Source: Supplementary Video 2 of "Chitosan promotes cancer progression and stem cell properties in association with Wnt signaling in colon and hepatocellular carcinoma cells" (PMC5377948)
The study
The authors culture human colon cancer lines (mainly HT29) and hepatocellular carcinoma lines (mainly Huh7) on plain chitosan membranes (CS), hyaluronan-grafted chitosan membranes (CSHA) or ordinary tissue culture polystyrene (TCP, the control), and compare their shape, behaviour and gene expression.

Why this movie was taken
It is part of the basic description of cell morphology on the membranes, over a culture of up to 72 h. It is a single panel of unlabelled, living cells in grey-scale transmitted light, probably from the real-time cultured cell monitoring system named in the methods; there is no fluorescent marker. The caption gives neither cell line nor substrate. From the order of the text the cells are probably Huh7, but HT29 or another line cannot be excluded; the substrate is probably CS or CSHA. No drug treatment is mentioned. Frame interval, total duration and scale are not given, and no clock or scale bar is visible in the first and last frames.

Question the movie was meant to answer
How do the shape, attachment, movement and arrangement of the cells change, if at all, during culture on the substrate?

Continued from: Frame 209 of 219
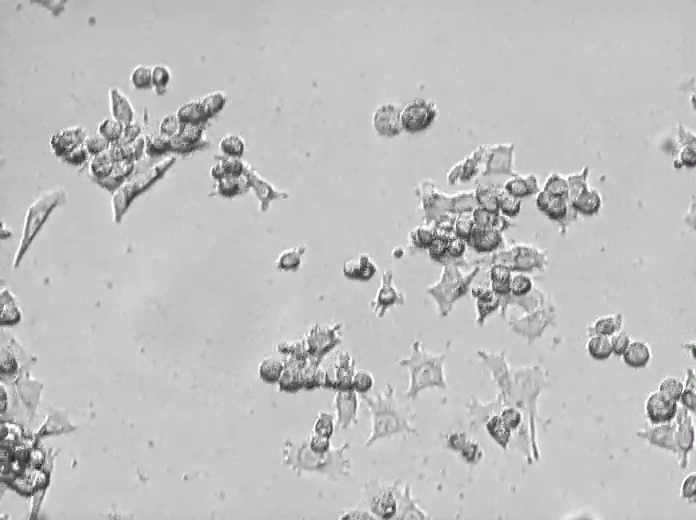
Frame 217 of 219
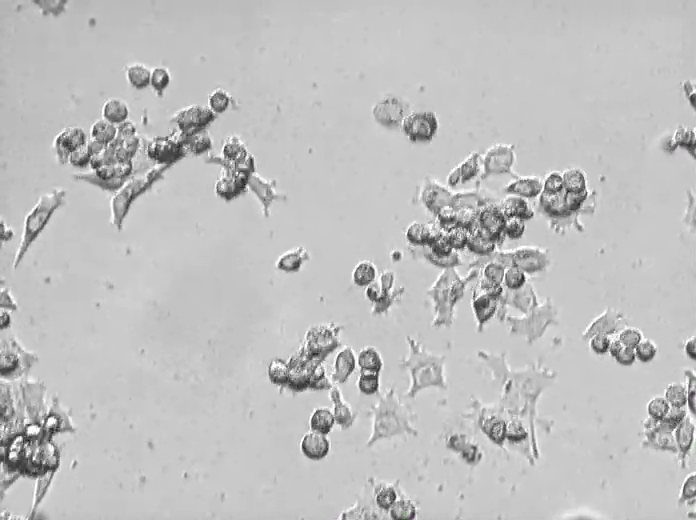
The lower cluster's junctions fail faster than its cells can repack, so the row it closed at frame 208 soon breaks: its right members part from the rest by about frame 212, and by frame 216 an oval cell and a stacked round pair stand free. The spindle below also loses its hold, shortens, then reaches the neighbouring round cells with a thin process. Beside it, the broad, fringed cell retracts between frames 213 and 215 into a large sphere, through mitotic entry or adhesion loss; it has not divided. Above the upper-left knot, a tall triangular cell does the same even faster, going from spread at frame 211 to spherical at frame 212, and also stays undivided.

The central round pair loosens and swings onto the star-shaped cell by frame 212, but only one partner stays with it. In the right-hand trio's group, smaller round bodies replace larger ones by frame 213, probably through division. The group right of the aggregate instead gathers into a rosette above a spiky, spread base, combining cohesion with substrate grip.

The pale cell of the upper-central pair fades to a granular ghost by frame 217 while its partner draws away from it, which makes death more likely than spreading. The older dead pair remains inert.

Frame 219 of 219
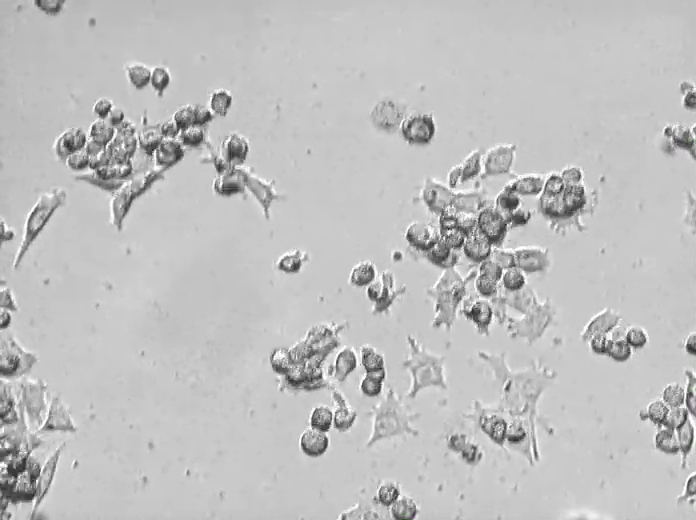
Cohesion, spreading and division are all still under way as the recording ends. The round single above the upper-left knot turns ragged at frame 218 and is two smaller bodies by frame 219, most simply late mitosis with cortical blebbing. The large sphere below the lower cluster stays undivided, so its rounding remains unexplained.

At the large aggregate's right side, two round cells shift and one meets the spindle cell beside the rosette, so cell contacts link these groups again. Below, the teardrop cell shortens and rounds as its tail withdraws, probably releasing its distant adhesion. In the left-edge cluster, the refractile mass moves off a flat, pointed cell, leaving that cell's substrate grip exposed.

Over the whole movie, the cells go from almost uniformly rounded to a lasting mixture of flat, spindle and round forms in loose clusters. Neither a continuous sheet nor a stable compact spheroid forms, probably because adhesions to substrate and neighbours keep turning over. Without a control, the substrate's contribution cannot be isolated.

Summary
These carcinoma cells take their shape from substrate adhesion, cell-cell adhesion and cortical contractility, with division repeatedly resetting the balance. Frame 1 shows a different field, so frame 2 is the usable baseline: rounded cells, mostly in loose clusters. By frames 16-30 some cells spread into spindles and pull clusters apart, and by frame 104 polygonal, spindle and broad flat cells are common. The area covered by cells grows from about 6% of the field at frame 2 to 16% at frame 104 and 24% at the end, through spreading, division and cells entering at the edges. Spreading stays reversible: many upper-left cells round by frame 124 and re-spread by frame 136. Clusters likewise split and rejoin, as the large aggregate does around frames 69-73, 88-104, 124 and 134. Division probably runs through most of the movie: single round cells become two at frames 41-43, 108-109, 110-111 and 124-125, and most clearly at frames 164-166, when the central cell pinches. Other rounding remains unexplained, since loss of adhesion can resemble mitotic rounding (PMC10165398). By frames 198-219 more cells are rounded and piled on or beside flat ones, so the late movie swings partly back toward clustering. Adhesion turnover is my inference from shape, since no adhesion molecule is labelled.

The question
The movie answers partly. Cells change from rounded (frame 2) to mixed flat, spindle and round forms (frame 104), then gather more round cells into loose, multilayered-looking clusters (frames 198 and 219). Attachment strengthens in many cells but is repeatedly lost and regained. Most movement is local reshaping and partner exchange; a clear approach over distance is the central daughters reaching the aggregate at frames 170-173. No continuous sheet or stable compact spheroid forms. The paper's other movie shows what compaction looks like: dispersed round cells merge into smooth, dense spheroids and hardly spread. Its line and substrate are not stated here, so it is a contrast, not a control. The movie cannot give speeds or timing, because interval and scale are missing. Nor can it identify the line or show that chitosan or hyaluronan causes this behaviour.

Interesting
First, two isolated star-shaped cells below the large aggregate stay flat from frame 198 to 219, while an equally flat, fringed cell nearby becomes a sphere at frames 213-215. The stable ones could be more adhesive or sit on better-coated substrate, or the third may simply have entered mitosis. Confidence is high in the contrast, low in its cause. Tracking lineages and staining for paxillin, integrins, CD44 and adsorbed matrix would separate these.

Second, round cells repeatedly sit on or against flat ones, most densely in frames 198-219. Flat cells might serve as anchors for clusters, or division might simply supply poorly attached cells. Confidence is moderate. Confocal stacks, E-cadherin blocking and reversible mitotic arrest would test this.

Third, cells appear to die at two speeds. One member of a round pair loses its rim at frame 101, is a swollen pale disc by frame 102 and collapses by frame 107, whereas one of the upper-central pair fades slowly from about frame 190 to a granular ghost by frame 217. The first looks lytic; the second could be slower loss of viability or flattening. Confidence is fairly high for the first, moderate to low for the second. Propidium iodide, annexin V, and caspase or necroptosis inhibitors would distinguish the routes.

